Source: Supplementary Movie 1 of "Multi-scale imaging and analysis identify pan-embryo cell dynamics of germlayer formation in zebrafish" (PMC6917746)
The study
The authors use a custom four-lens light sheet microscope to image whole living zebrafish embryos through gastrulation, then segment and track cells of all three germlayers.

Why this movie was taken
It is the basic whole-embryo view of one wild-type embryo carrying three transgenic reporters: h2afva-mCherry (all nuclei), mezzo:eGFP (mesendoderm, cytoplasmic) and sox17:H2B-tBFP (endoderm, nuclear). Left: h2afva-mCherry nuclei in grey. Right: the same embryo coloured by identity, obtained by subtracting channels: cyan, cells without mesendoderm marker (epiblast early, prospective ectoderm late); red, mesendoderm; yellow, endoderm. The paper says yellow spots in its earliest still images are non-specific signal. Views from several sides are fused; only a shell near the embryo surface was recorded. A label marks the blastoderm at the start. The bar below runs from 4 to 18 hours post fertilisation (hpf); the methods give one time point every 2 min (the results text says 150 s). No scale bar is visible in the first and last frames.

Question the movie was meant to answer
When and where do cells of each germlayer appear, and how are they distributed over the embryo over time?

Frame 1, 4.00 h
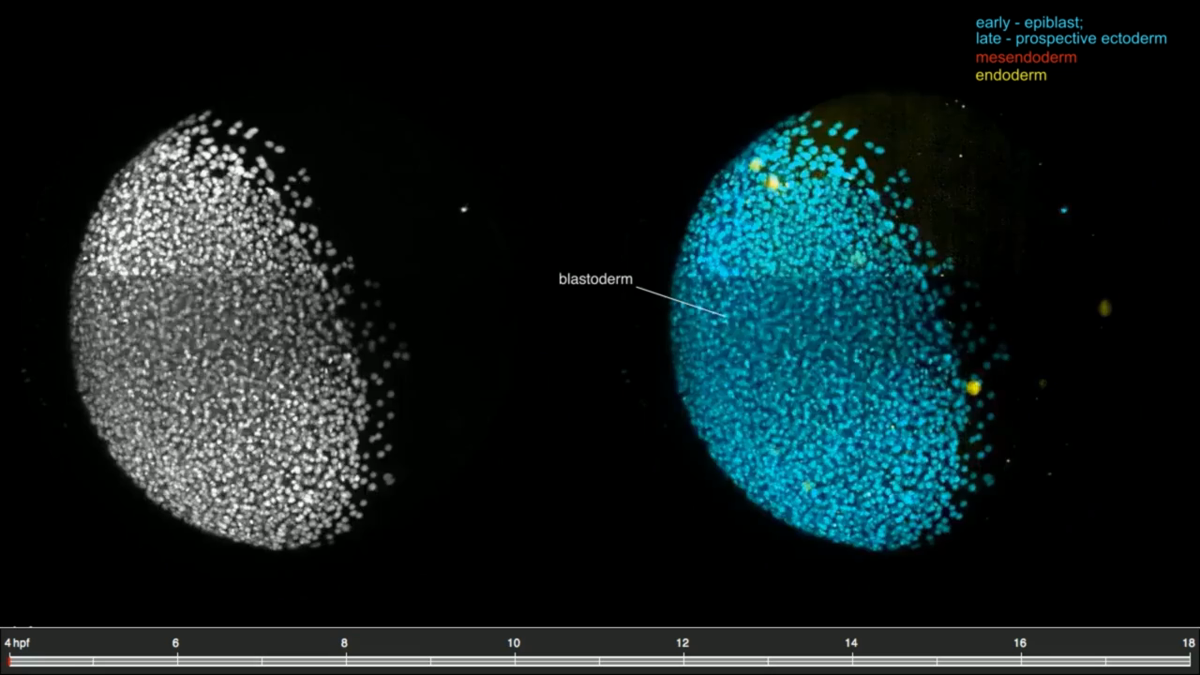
The zebrafish embryo begins as a cap of cells, the blastoderm, sitting on one large yolk cell. A thin enveloping layer covers the deep cells that will build the germlayers, and beneath the cap's rim the yolk syncytial layer holds nuclei in shared yolk cytoplasm. In other work, Nodal signals from this layer and the blastoderm margin induce mesendoderm, with the strongest or longest exposure favouring endoderm through Sox32 and then sox17. Epiboly spreads the blastoderm over the yolk while mesendoderm internalises at the margin. The experiment asks when and where mezzo and sox17 reporters mark these fates, bearing in mind that fluorescent protein lags behind the fate decision.

At 4 hpf the embryo is a late blastula: h2afva-mCherry nuclei crowd the cap while the vegetal yolk is almost bare, so most of epiboly lies ahead. Larger, sparser nuclei fringing the margin are probably yolk syncytial nuclei, though some may belong to enveloping cells. Essentially all blastoderm cells lack mesendoderm marker, which means uncommitted or not yet reporting, rather than ectodermal. The few endoderm-coloured spots are scattered, one of them far from any cell at the edge of the bare yolk, fitting the non-specific signal the authors report. The dimmer central band probably reflects view fusion, not fewer cells.

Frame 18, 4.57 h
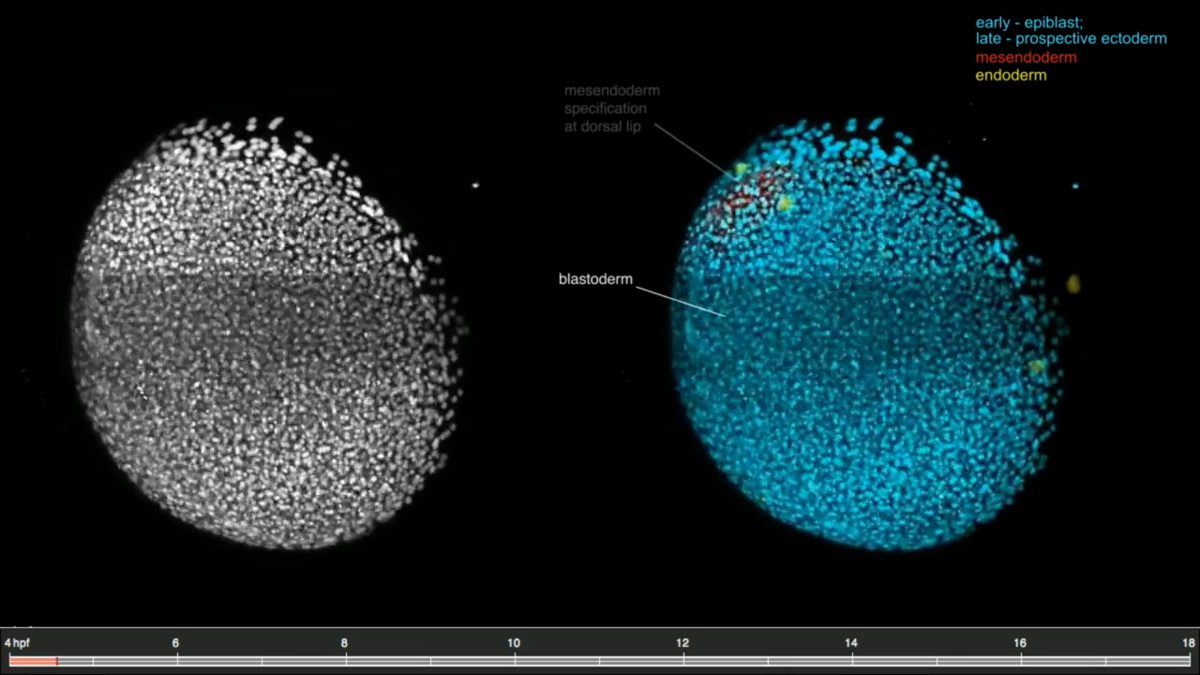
The embryo has begun to declare its first germlayer on one side only. From about 4.3 hpf a patch of deep blastoderm cells near the margin switches on the mezzo reporter, and by 4.57 hpf the cytoplasmic signal is brighter and covers a few dozen cells, at the site the label calls the dorsal lip. In other work, maternal β-catenin starts Nodal expression early on the dorsal side, and mezzo responds to Nodal. Because eGFP must be made and mature, these cells probably began responding well before the signal appeared. The rest of the margin is still unmarked, so its cells are either induced later or respond too weakly to see.

The blastoderm seems to spread quickly over the yolk, but most of this is the embryo turning its cap toward the viewer; in the study's motion-corrected version the cap widens only slightly, as expected for early epiboly. No inward movement of cells is visible, so the reporter precedes any visible internalisation. Two endoderm-coloured spots beside the patch were there before mezzo came on and persist, dimming for a while. Signal that precedes the mesendoderm marker is unlikely to be sox17 onset, so it is probably non-specific.

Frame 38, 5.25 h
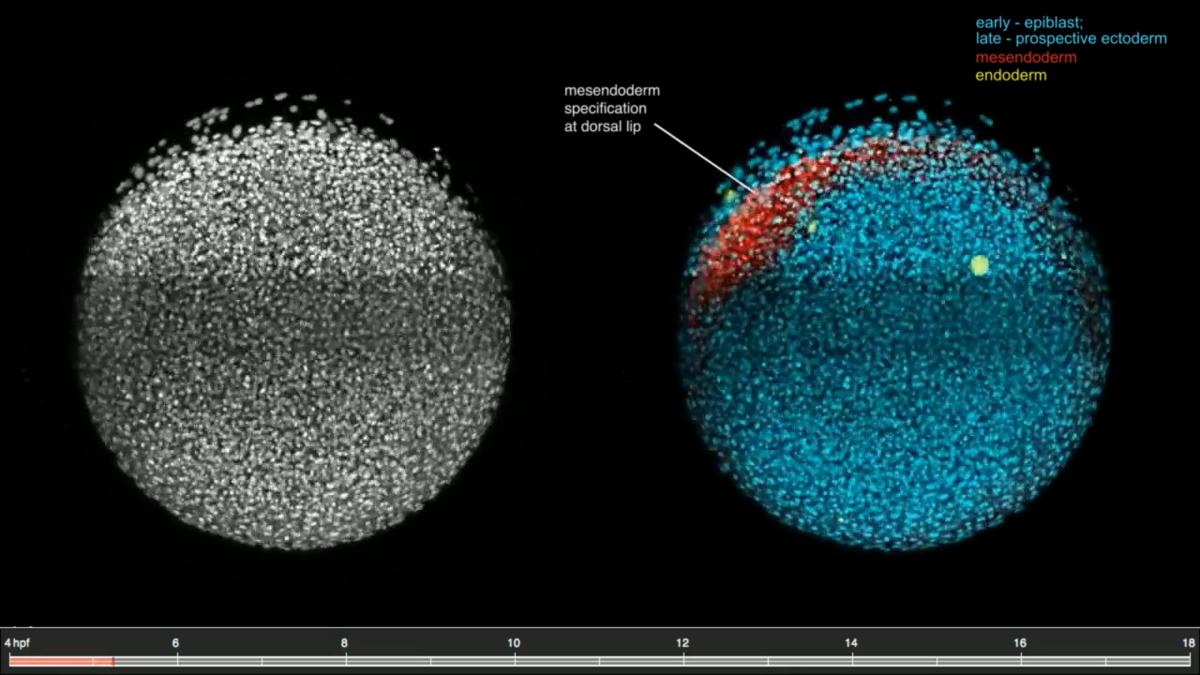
The embryo is extending mesendoderm specification from the dorsal patch around the blastoderm margin. The dorsal cells brighten first and form a broad mezzo-positive band. By about 5 h a thinner, dimmer arc continues along the lateral margin, and by 5.25 h faint signal reaches the far side. Previously unmarked cells appear to switch on where they are, so the arc probably grows by new expression rather than by dorsal cells migrating. This answers the earlier question: much of the remaining margin was simply later or weaker. In other work, maternal Eomesa switches on the Nodal gene ndr1 around the whole margin, β-catenin signalling drives it dorsally, and Nodal feedback strengthens it and aids its ventral spread (PMC9178097). The movie cannot separate such a relay from a local delay.

Epiboly continues, but the outline rounds up largely because the embryo keeps turning its cap toward the viewer; with that motion removed, a cap still covers only part of the yolk at 5.25 h. The turn also carries more of the margin into view, so the moment each stretch switched on is uncertain. The sparse nuclei beyond the band stay unmarked, fitting enveloping or yolk syncytial nuclei. Internalisation is still not evident. The large isolated endoderm-coloured spot comes in with the turn from the edge of the bare yolk, so it probably sits on the yolk surface and is non-specific.

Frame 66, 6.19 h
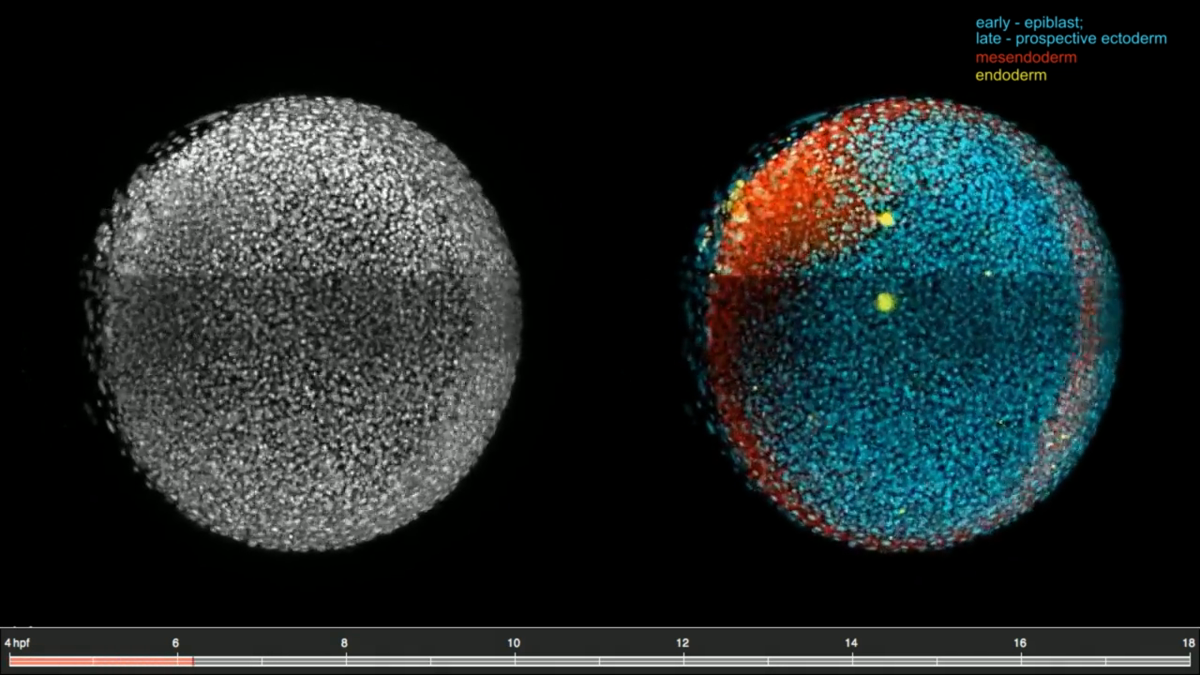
The embryo is entering gastrulation: it completes its marginal ring of mesendoderm and builds the shield, the dorsal organiser. Mezzo signal now runs around nearly the whole visible margin, still weakest and most mixed with unmarked cells opposite the dorsal side. There, nuclei also crowd into a band, fitting a germ ring thickened by internalisation.

The dorsal population widens into a broad sheet whose front advances toward the animal pole. In other work, internalised mesendoderm moves this way beneath the epiblast. Directed migration is therefore likely, but new expression could contribute, and this projection does not resolve the layers. Embryo rotation probably shifts the ring into view as well.

Several sox17-coloured nuclei now cluster at the dorsal margin, where only a spot or two lay before. These are probably the first genuine endoderm-marker signal, perhaps including dorsal forerunner cells, which also express sox17. Their onset cannot be dated here: between one frame and the next, at about 5.7 h, the whole endoderm channel brightens, background haze and non-specific spots included, while mezzo signal rises smoothly. The cells may therefore have been making sox17 reporter earlier, below detection. The spot at the front of the dorsal sheet was there before the sheet formed, so it is probably not endoderm.

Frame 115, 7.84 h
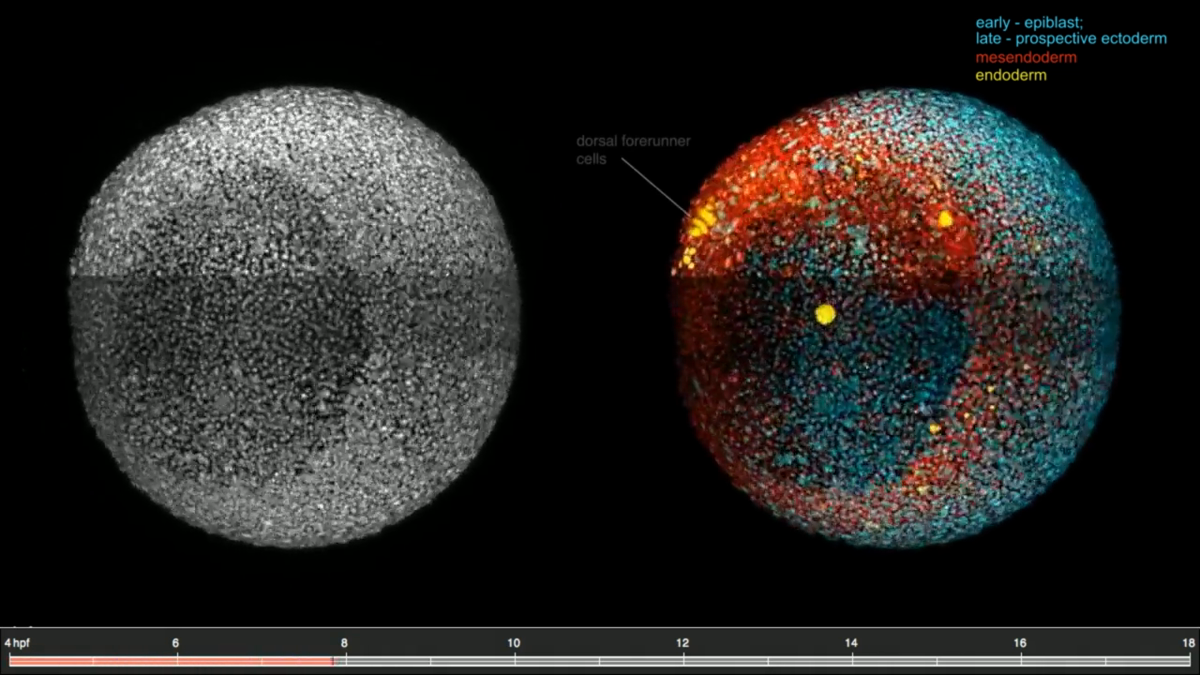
The embryo is gastrulating, with two movements running in opposite directions: the blastoderm margin closes over the vegetal yolk while internalised mesendoderm heads for the animal pole. Both faces of the embryo are superimposed in this view, so the two appear to converge. The dorsal mezzo-positive sheet extends as a broad tongue, its front moving away from forerunner cells that stay put. The ring opposite widens and its inner edge closes in around a sparser centre, but this edge is the advancing margin on the other face, and the sparser centre is where uncovered vegetal yolk lies behind or in front of unmarked animal cells. The fronts therefore do not meet, and their opposed motion says nothing for migration: late in the interval a turn of the whole embryo also carries the two faces in opposite directions. Better evidence for migration is the tongue lengthening away from the forerunners. In other work, prechordal cells migrate collectively beneath the epiblast, while Toddler (Apela) signalling promotes ventrolateral movement (PMC5679751).

The sox17-positive cluster stays at the dorsal margin and brightens; the label now confirms dorsal forerunner cells, which typically stay at the margin and later form Kupffer's vesicle. Small endoderm-coloured nuclei also appear within the dorsal sheet and the opposite mesendodermal band, probably early endoderm beginning to disperse. The bright spot at the dorsal front travels with it but predates the mezzo signal. The large isolated spot moves the other way, with the shrinking vegetal area, as expected if it sits on the yolk.

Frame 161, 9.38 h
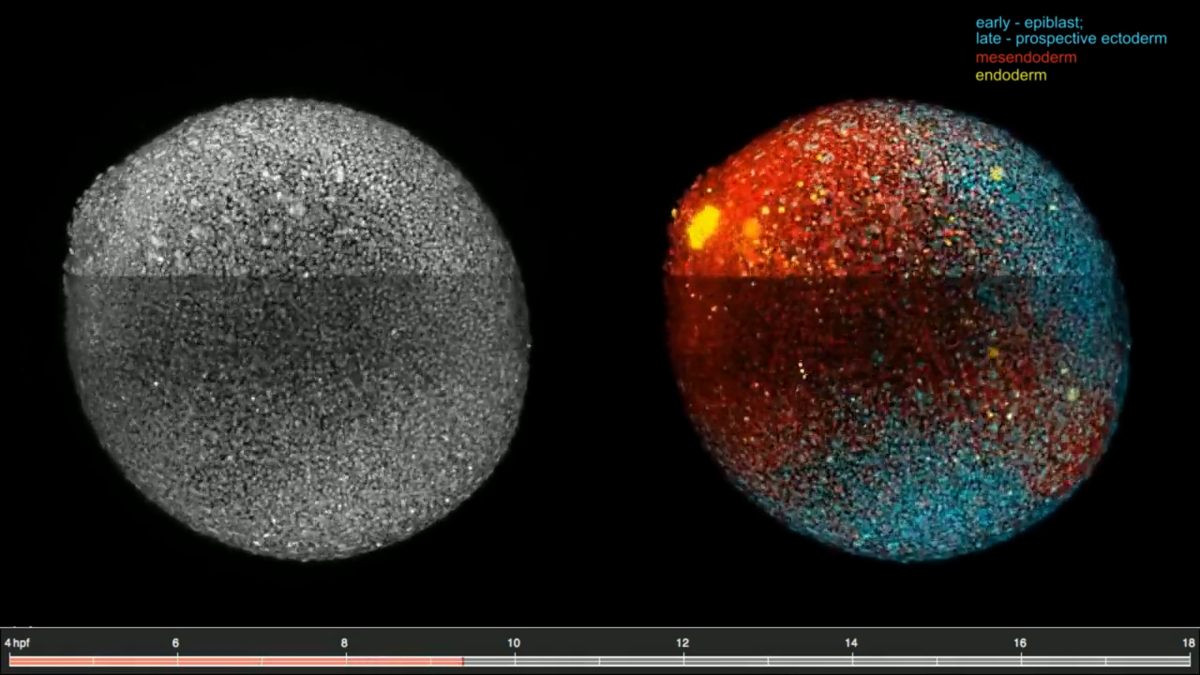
The embryo is finishing epiboly: its crowded germ ring closes around the sparsely nucleated vegetal yolk, which shrinks to a small hole by 8.6 h and disappears near 8.9 h beside the dorsal forerunner cells. The large isolated spot travels with the shrinking opening and ends beside the forerunners as it shuts, which fits a mark on the yolk surface. In other work, actomyosin tension in the yolk syncytial layer and enveloping layer helps draw this opening shut.

The forerunner cells condense from separate spots into one compact mass, a likely step toward Kupffer's vesicle, though no lumen is visible. The surrounding mesendoderm brightens and bulges, probably the forming tailbud. The front of the dorsal tongue, on the opposite face, advances away from closure and past the place where the two fronts overlapped. This supports animalward migration, although the embryo is also turning. Small endoderm-coloured spots scatter through the mesendoderm, as dispersing endoderm would; in other work endoderm spreads over the yolk by random walk until late epiboly (PMC5450312). The bright spot at the dorsal front fades from view near 8.5 h as it enters the dim fused band. The one now in unmarked territory came in from the embryo's edge and merely crossed its path, so it says nothing about the first spot's identity.

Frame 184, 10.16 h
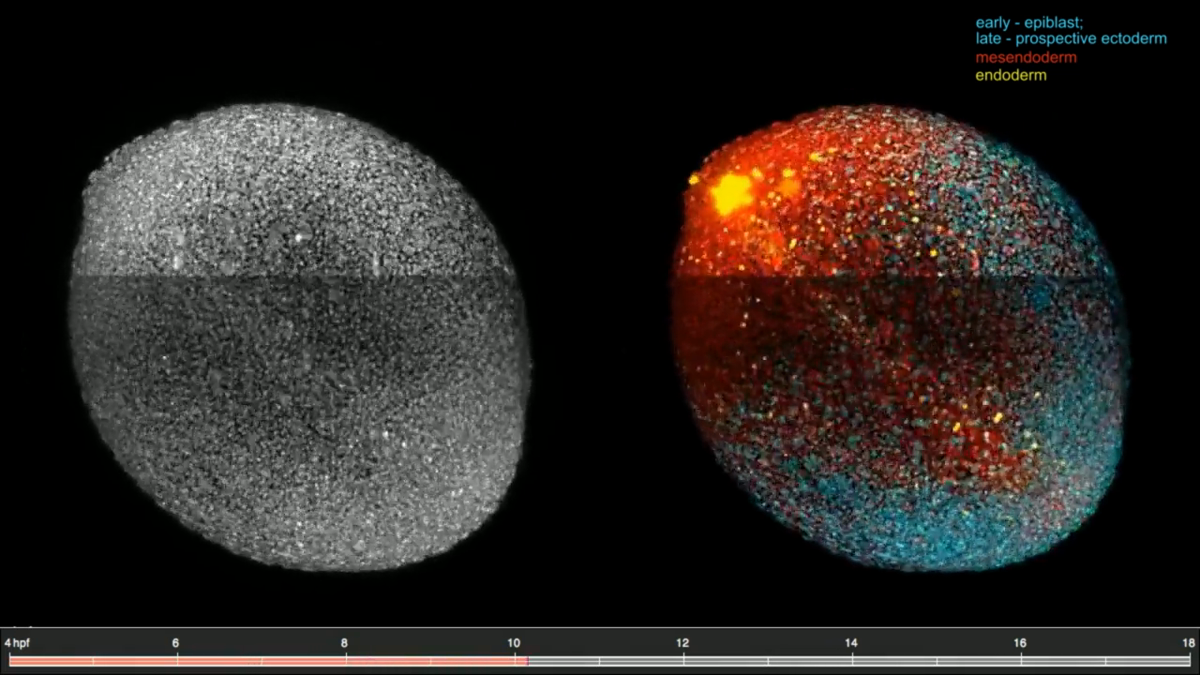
The embryo has passed from late gastrulation to about the bud stage, and its axis is elongating. The outline changes from nearly round to oval, with the long axis running roughly from the tailbud toward the opposite pole. In other work, Wnt/PCP-guided convergence and extension drives this lengthening, although rotation also changes the view. The front of the dorsal tongue, probably the leading anterior mesendoderm, passes around the embryo's edge by about 10 h, through its own advance, the turn, or both.

Behind it, a second mesendodermal patch sharpens against the prospective ectoderm from about 9.5 h and then stays nearly in place. This looks more like compaction or local brightening than rapid advance. It may be anterior mesendoderm trailing the front, but whether axial or lateral is unclear. Endoderm-coloured nuclei become conspicuous along its borders from about 9.65 h, and the brightest persist while drifting slowly, which supports real sox17-positive cells over flicker. Their appearance could reflect reporter accumulation or arrival in view.

The forerunner mass remains compact within the brightening tailbud, still without a visible lumen.

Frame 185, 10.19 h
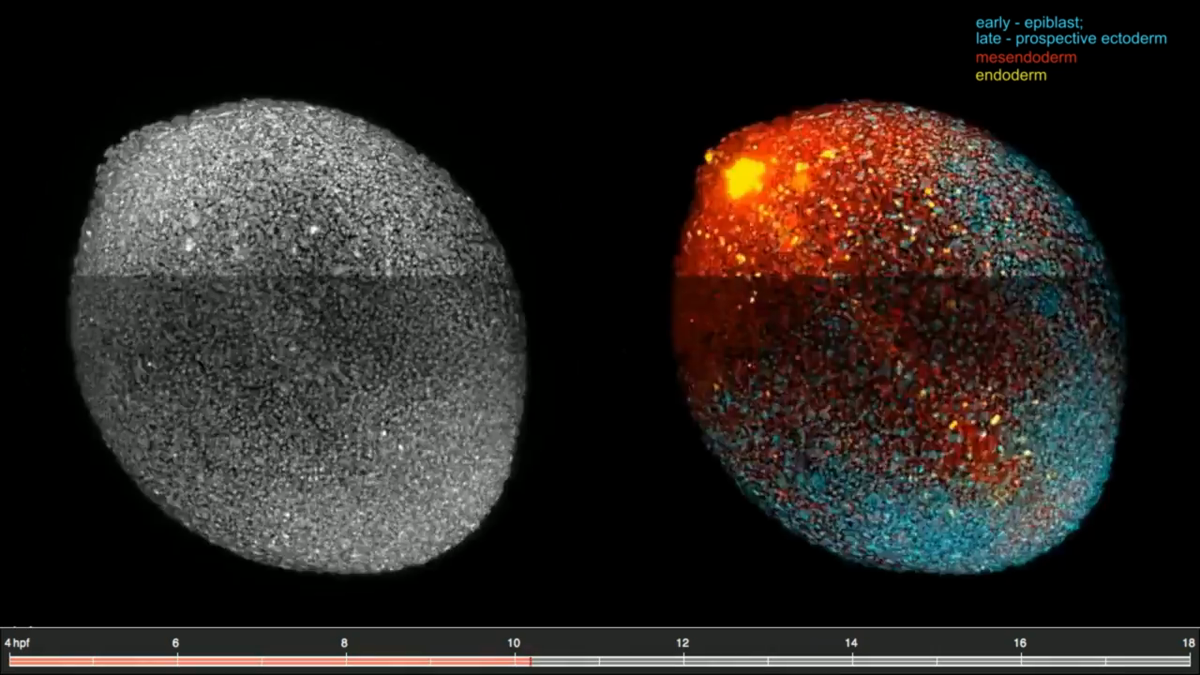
The embryo shows no new germlayer event in this roughly two-minute step; instead, it turns nearly as a whole, by about 6 degrees in the plane of view. The forerunner mass, its neighbouring sox17-coloured spots and the surrounding tailbud shift together and largely keep their spacing. Their displacement is about 30 µm if the embryo is some 0.7 mm across, too large for cells that typically crawl at a few micrometres per minute. Tissue around the distant mesendodermal patch moves roughly half as far and in the opposite direction, as expected of a solid body rotating about a point between the two. The embryo had been turning by only about half a degree to one degree per frame, so it probably slipped in its mount, though the cause is not visible.

The elongated shape persists and tilts with the tissue, which supports real axis lengthening rather than just a changed view. The extra endoderm-coloured nuclei beside the tailbud are weak evidence for new sox17 expression, because the turn moves cells out of the dimmer fused view. The forerunner mass remains compact, with no lumen visible.

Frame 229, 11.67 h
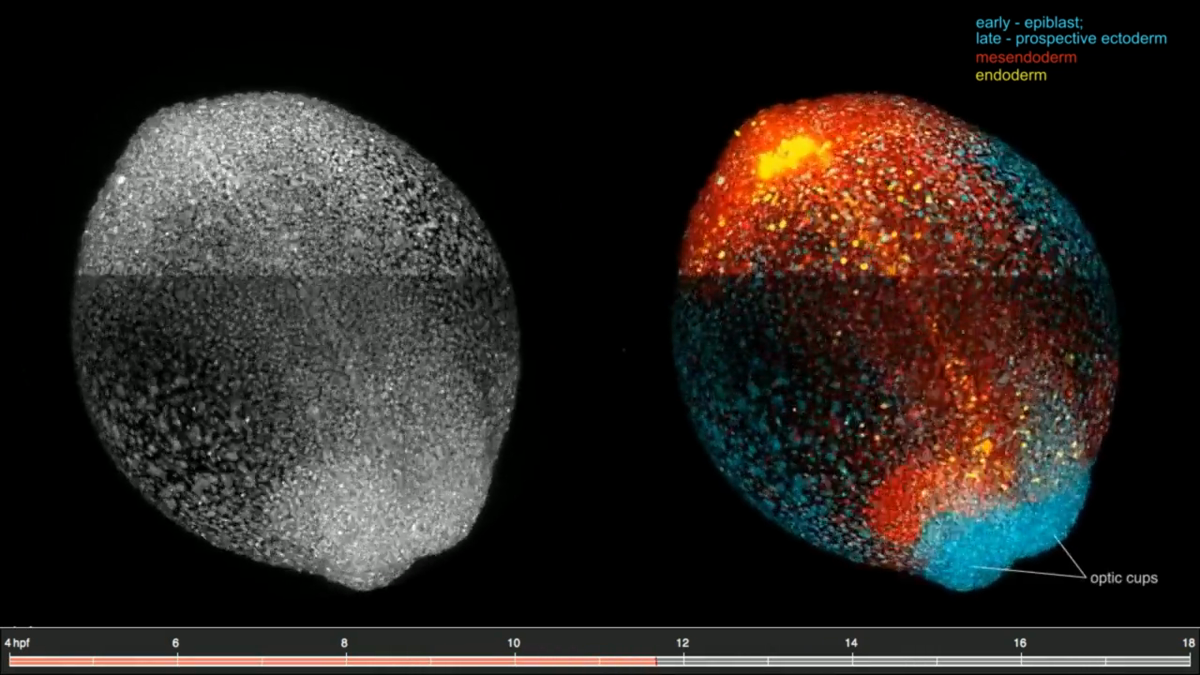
The embryo enters early segmentation and converts a broad sheet of germlayers into a head and body axis. Prospective ectoderm thickens at the anterior end into two outward bulges, labelled optic cups; at this age they are probably evaginating optic primordia, before true cup formation. Beside them a mesendodermal patch emerges from about 10.3 h amid unmarked cells, near where the dorsal front had gone around the embryo's edge, then enlarges and sharpens against the ectoderm. This continuity makes it probably the polster, the prechordal tissue that forms hatching gland, clearing the overlying neural plate as it advances, though reporter accumulation or slight turning could contribute.

The mesendoderm between head and tailbud narrows into a strip, and the neighbouring flank becomes sparsely nucleated, supporting convergence over rotation alone. This makes the second patch seen at 10.16 h more likely axial or near-axial. Endoderm nuclei line up along the strip, fan out more faintly beside the head, and become numerous near the tailbud; in other work, Cxcl12–Cxcr4 signalling ties endoderm to mesoderm during such movements. Their persistence makes sox17-positive identity likelier. The forerunner mass elongates, without a resolvable lumen.

